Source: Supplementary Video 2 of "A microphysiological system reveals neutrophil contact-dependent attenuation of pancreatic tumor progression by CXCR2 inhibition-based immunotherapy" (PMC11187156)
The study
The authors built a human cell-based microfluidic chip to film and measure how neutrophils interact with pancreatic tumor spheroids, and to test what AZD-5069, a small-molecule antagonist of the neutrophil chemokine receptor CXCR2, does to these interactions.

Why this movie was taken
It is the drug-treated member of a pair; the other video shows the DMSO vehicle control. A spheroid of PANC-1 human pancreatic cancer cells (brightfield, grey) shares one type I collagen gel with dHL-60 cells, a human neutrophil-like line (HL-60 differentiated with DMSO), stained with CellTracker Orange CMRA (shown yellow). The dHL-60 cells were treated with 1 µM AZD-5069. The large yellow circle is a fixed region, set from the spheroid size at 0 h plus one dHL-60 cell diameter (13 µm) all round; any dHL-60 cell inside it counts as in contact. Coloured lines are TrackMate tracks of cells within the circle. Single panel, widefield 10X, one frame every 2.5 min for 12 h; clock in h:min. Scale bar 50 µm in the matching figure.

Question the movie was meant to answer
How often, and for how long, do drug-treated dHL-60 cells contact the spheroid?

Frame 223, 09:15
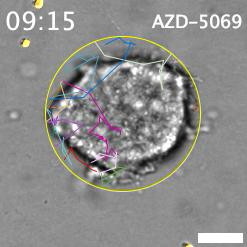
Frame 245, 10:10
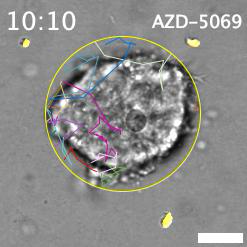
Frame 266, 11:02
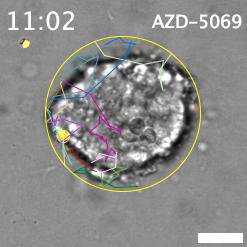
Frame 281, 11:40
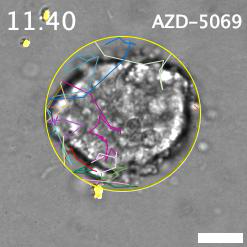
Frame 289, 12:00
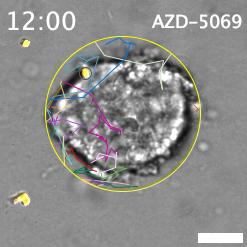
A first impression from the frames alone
A labelled dHL-60 cell seems to lose its displayed label and regain it, so some contacts may be invisible to the assay. Seen: a labelled cell at 10:10 is replaced at 10:15, about 18 µm away, by a similarly shaped cell without displayed label. A labelled cell is farther out at 10:37. At 09:35 a cell left of the spheroid shows only a small labelled part, and at 07:25 a polarized cell shows none. Inference: these may be the same dHL-60 population dropping below a display threshold or leaving the fluorescence focus, rather than permanently unstained cells. The stationary cell stays labelled, so this is not a general dye failure. It matters because contacts are counted from label, including the three and a half hours without contact.

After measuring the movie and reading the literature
Crawling neutrophil-like cells flicker out of the label
Some crawling neutrophil-like cells lose their displayed fluorescent colour for minutes and regain it, probably because they leave the plane of focus, so counting tumour contacts from colour alone can lose cells for a while.

Two tests the claim needs cannot be run: raw fluorescence and cell depth are not in the movie. The cause is therefore inferred.

What is seen: in the gel at upper right, one isolated dHL-60 cell is yellow at frames 241-246, colourless at 247-249, partly coloured at 250 and yellow at 251-253, with another fade at 254-255. A swap with an unstained neighbour is unlikely at 0.0023 such objects per frame within 16 px, and the stationary cell stays labelled. Checked by eye, 3 of 5 automatically found cases in the drug movie are convincing, 1 is false and 1 unclear; in the DMSO control about 9 of 20 are convincing. It is thus not confined to the drug. The 07:25 crawler is never coloured in view and shows nothing either way.

Likely cause: cells drift out of the one widefield plane in a channel about 164 µm high; Fig. 1 shows cells spread in depth. In the named cell, colour falls as the brightfield core brightens (Spearman -0.82 over 12 serial frames), and the same measure separates labelled from unlabelled objects (AUC 0.98 and 0.96). Against it: of 11 convincing track pieces only 7 show a clear shift, 3 almost none and 1 the reverse, and some uncoloured cells look sharp and stretched. Shape change or a focus offset between channels may contribute. I put defocus at 70%.

Does it matter? Contacts are TrackMate tracks on fluorescence. In 1 case inside the ring, a cell turns pale at frame 109 and loses its circle while its track jumps to another cell; a new track starts nearby at 114. The loss and jump are seen; double counting of one cell is inferred. The stronger idea, that the quiet hours hide contacts, was not supported: a search of the annulus that finds faint objects elsewhere showed no crossing cell between the labelled visits at its ends, and the frames inspected show edge motion. Cells over or under the spheroid remain untested.

The paper does not report this in the Methods, limitation passages, Figs. 1, 4 and 6, or supplement text. The problem is known: PMC6909357 says that out-of-focus cells in collagen defeat automated tracking, and PMC6397148 shows that broken neutrophil tracks can miscount touches. What remains new is only this instance. It is an ordinary imaging limit and a caution for absolute contact numbers; one movie per arm cannot say whether it biases the drug comparison.

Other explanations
1) Different individuals: about 5% for the 241-256 cell (0.0023 per frame chance, graded states), but it does explain a good part of the automatic links and may explain the 07:25 crawler. 2) Shape change, thinning of the cell, or a focus offset between channels: about 20%, raised because some uncoloured cells are sharp and elongated and DMSO 27-30 opposes the core test. 3) Bleaching or dye loss: <2%, colour returns, stationary cell stable. 4) Dropped exposure or compositing fault: <2%, other cells labelled in the same frames. 5) White clipping: <3%. 6) Many contacts hidden in the quiet 3.5 h: not supported. Moving-object search of the annulus, frames 160-250, gave labelled cells only at the ends (165, 249-250) and otherwise small changes; those inspected (216-238) are spheroid edge and protrusions. The same search picked up faint or unlabelled objects at 98, 101 and 109-112. Unlabelled cells over or under the spheroid body cannot be tested.

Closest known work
Nearest opened: PMC6909357 (passages) states that out-of-focus cells in different z planes of collagen gels make automated tracking unreliable, especially for fast immune cells; same problem, avoided there with a single-plane gel. PMC6397148 (passages): neutrophil tracks fragment when cells escape detection and touching events are miscounted; cause there is spreading in label-free brightfield. PMC3526591 (passages): neutrophils in collagen imaged in 5 layers 20 µm apart and tracked at best focus. PMC5809147 (not opened, abstract): out-of-focus loss as a known bias for molecules. Left as new: only this instance, in this chip's movies, with one lost and mislinked contact.

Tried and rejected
Stationary-cell box in a check missed the cell and was redone. Raw unlabelled object counts include protrusions, debris and text edges. Automatic link counts overstate the effect: on the strips 3 of 5 drug and about 9 of 20 DMSO pieces held up. Core test over the convincing pieces is weaker than over all links (7 of 11 clear, 1 opposite). Quiet-interval hidden contacts searched for and not supported. A full contact recount in both arms was not possible without raw fluorescence.

